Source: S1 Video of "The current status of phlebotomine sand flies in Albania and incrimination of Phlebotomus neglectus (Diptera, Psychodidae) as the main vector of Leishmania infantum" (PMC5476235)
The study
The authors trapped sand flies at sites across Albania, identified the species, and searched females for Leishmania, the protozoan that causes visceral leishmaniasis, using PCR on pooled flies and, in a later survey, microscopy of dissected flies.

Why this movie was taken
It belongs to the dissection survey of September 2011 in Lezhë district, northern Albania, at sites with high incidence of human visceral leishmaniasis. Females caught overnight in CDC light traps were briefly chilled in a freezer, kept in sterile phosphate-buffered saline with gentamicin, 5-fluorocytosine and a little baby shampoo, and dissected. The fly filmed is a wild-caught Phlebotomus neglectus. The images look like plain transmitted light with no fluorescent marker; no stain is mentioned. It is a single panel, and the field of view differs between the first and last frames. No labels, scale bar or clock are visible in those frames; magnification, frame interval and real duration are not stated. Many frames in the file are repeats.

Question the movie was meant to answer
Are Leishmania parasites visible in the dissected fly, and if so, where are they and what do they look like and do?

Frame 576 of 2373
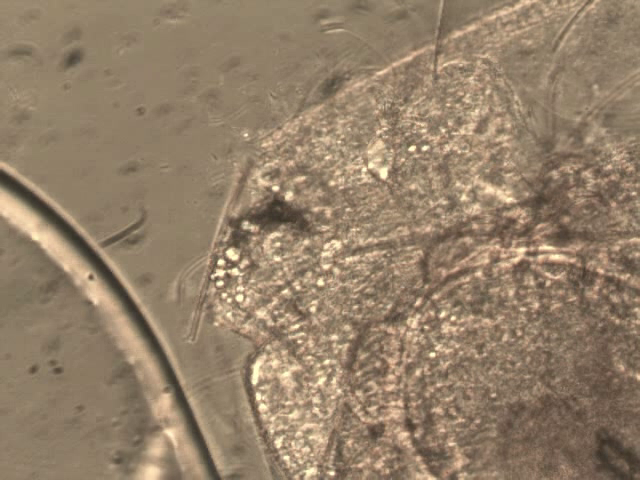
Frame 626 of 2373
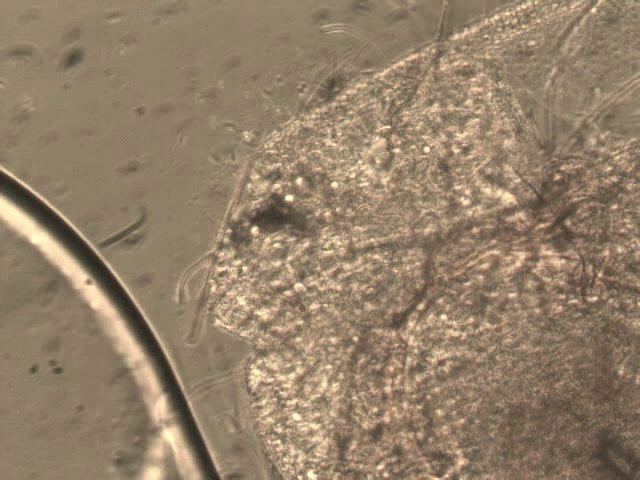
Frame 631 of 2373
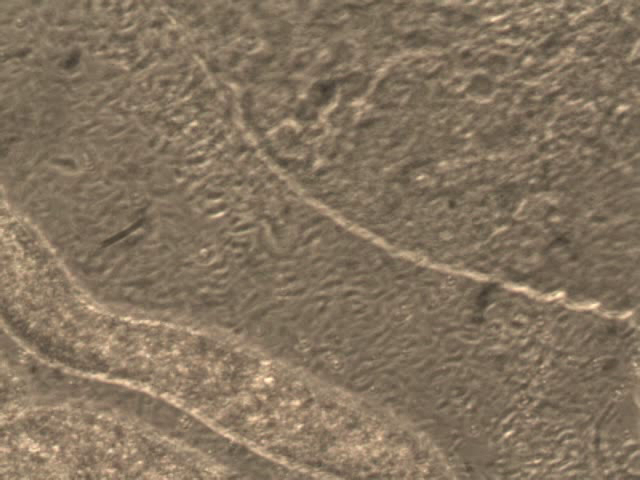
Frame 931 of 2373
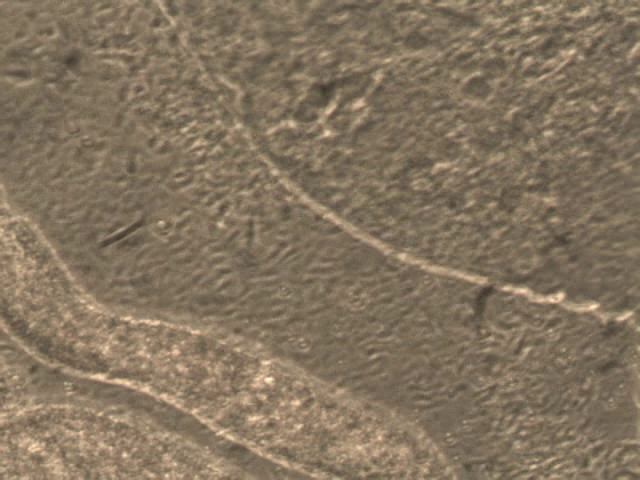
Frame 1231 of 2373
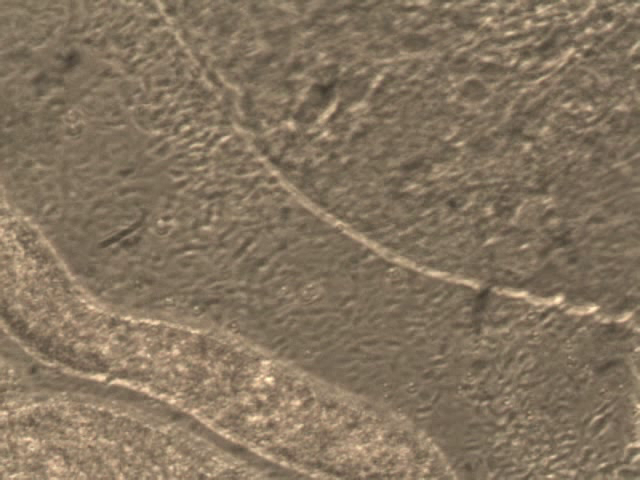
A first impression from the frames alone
Very dense crowd of slender bodies reshuffles beside motionless organs: probable heavy flagellate infection of a wild fly. Seen: short, thin contours pack the gap and lose their pattern within a few tens of frames, much faster than the slow common creep, while granules in the tubule keep position and sharpness. Established: infected sand flies can carry large numbers of flagellated promastigotes that stay motile in saline. Inference: these are probably Leishmania promastigotes in very high number, which would suggest a well-established infection and not a few survivors of a blood meal. No flagellum is resolved, so genus and species stay open.

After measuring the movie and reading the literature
Dense swarm of parasites spilling from a fly
Slender bodies, very probably Leishmania parasites, crowd the fluid beside a dissected wild sand fly's organs and shift position while the organs stay still, which is the heavy infection the paper says this video shows.

What cannot be shown comes first. The movie alone does not prove that the bodies swim. A passive control, two overlapping layers drifting at different speeds, leaves as much residual motion as the real pictures: the real value is higher at only 9 of 12 start times in the open gap, and at 2 and 3 of 12 in two dense patches. There is no scale, clock, visible flagellum or uninfected fly.

What is there is clear. Female sand flies pick up Leishmania with blood, and the parasites multiply in the gut as slender promastigotes. The gap beside the tubule is packed with slender, curved bodies. After repeats are dropped, the open gap loses its pattern within about eight distinct pictures (correlation 0.20-0.27), while the tubule keeps its own (0.95). Codec, focus or stage movement would have changed both.

The first reader's picture of one reshuffling crowd needs correction. A steady current carries the open gap toward the upper left at 18 of 18 start times, and only 6% of 542 tracks oppose their neighbours. Two patches hardly flow. Beyond a single rigid current some motion remains at 12 of 12 start times in all three regions, but only 74 of 368 and 59 of 249 patch tracks exceed 3 px. A later clip of the same fly repeats the slow crowd beside fast-changing fluid.

During a flow surge the open gap loses nearly half its contrast while both patches keep most of theirs (1281-1289). By 1297, however, the right patch has faded, and the other has shifted more than the tubule. So 'held in place' is at best partial, on two pictures of one fly.

I infer a heavy promastigote infection spilling into saline. The identification comes from the paper, not the pixels: one of 387 dissected flies 'harboured a massive mature infection', this video is cited, and its strain was cultured and typed as L. infantum MON-1. Fig 2B marks the site. The reader's inference is right and already published.

The source text I read does not mention dense patches against drifting parasites. The nearest account is a review of promastigotes packed in secretory gel that look immobile until freed; such plugs have been imaged in laboratory flies. Gel, attachment and sheltered fluid all remain possible here. Staining gel in fresh dissections under gentle flow, at higher magnification with a clock, would separate them and test swimming. As a finding it is ordinary.

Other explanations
1) Passive bodies in a layered current: explains the common drift and, by the two-layer control, could explain the residuals; less natural in patches with almost no net flow. Not excluded from pixels; about 15% as the whole account of motion, which would still leave the bodies as promastigotes. 2) Brownian motion: patch MSD exponents 1.17 and 1.26, not calibrated; not excluded, about 5%. 3) Bacteria or yeast as the main population: buffer had gentamicin and 5-fluorocytosine and the fly gave a Leishmania culture; about 2%. 4) Sperm or tissue filaments: not tested; about 1%. 5) Codec, repeats, focus or stage motion as the main cause: excluded by the stable tubule in the same frames. For the patches: secretory gel, attachment to tissue, crowding in sheltered fluid or at another focal depth; undecided.

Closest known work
PMC5476235 (opened; the source): same fly and movie, states the massive L. infantum infection. Left as new after it: only the movie measurements. PMC6955719 (passages opened): wild P. perfiliewi, motile promastigotes in one dissected female, cultured and typed L. infantum; other species and place. PMC2675784 (passages opened; nearest for the patches): promastigotes in secretory gel 'like a cell pellet', looking immobile, regaining motility when the gel dissolves; a review, not a wild P. neglectus. PMC8396784 (passages opened): gel-parasite plug by micro-CT in lab-infected Lutzomyia with L. mexicana. PMC8238501 (passages opened): cultured L. mexicana swim at mean 18.3 and 29.5 micrometres per second; not comparable without scale. PMC2935393 (search summary only): stage-specific gut binding. Older P. neglectus records from Corfu, Zakinthos and Montenegro are known to me only as cited in the source.

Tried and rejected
One uniform reshuffling crowd: rejected (common current, slow patches). Creep alone: rejected, tubule stays at (0,0) while dirt on the membrane shifts about (6,-5) px over 110 pictures. My earlier claim that patch motion is clean evidence of independent movement, and that patches resist flow: narrowed after the two-layer control and the patch shifts. The single-layer control has its own tracker residual (open gap median 1.06-1.12 px, p90 2.98-3.22). The 'lens dirt' box in a check missed the dirt and was not used. A check failed before its correlations. Frames 1289 and 1293 are near-identical (0.95-1.00).

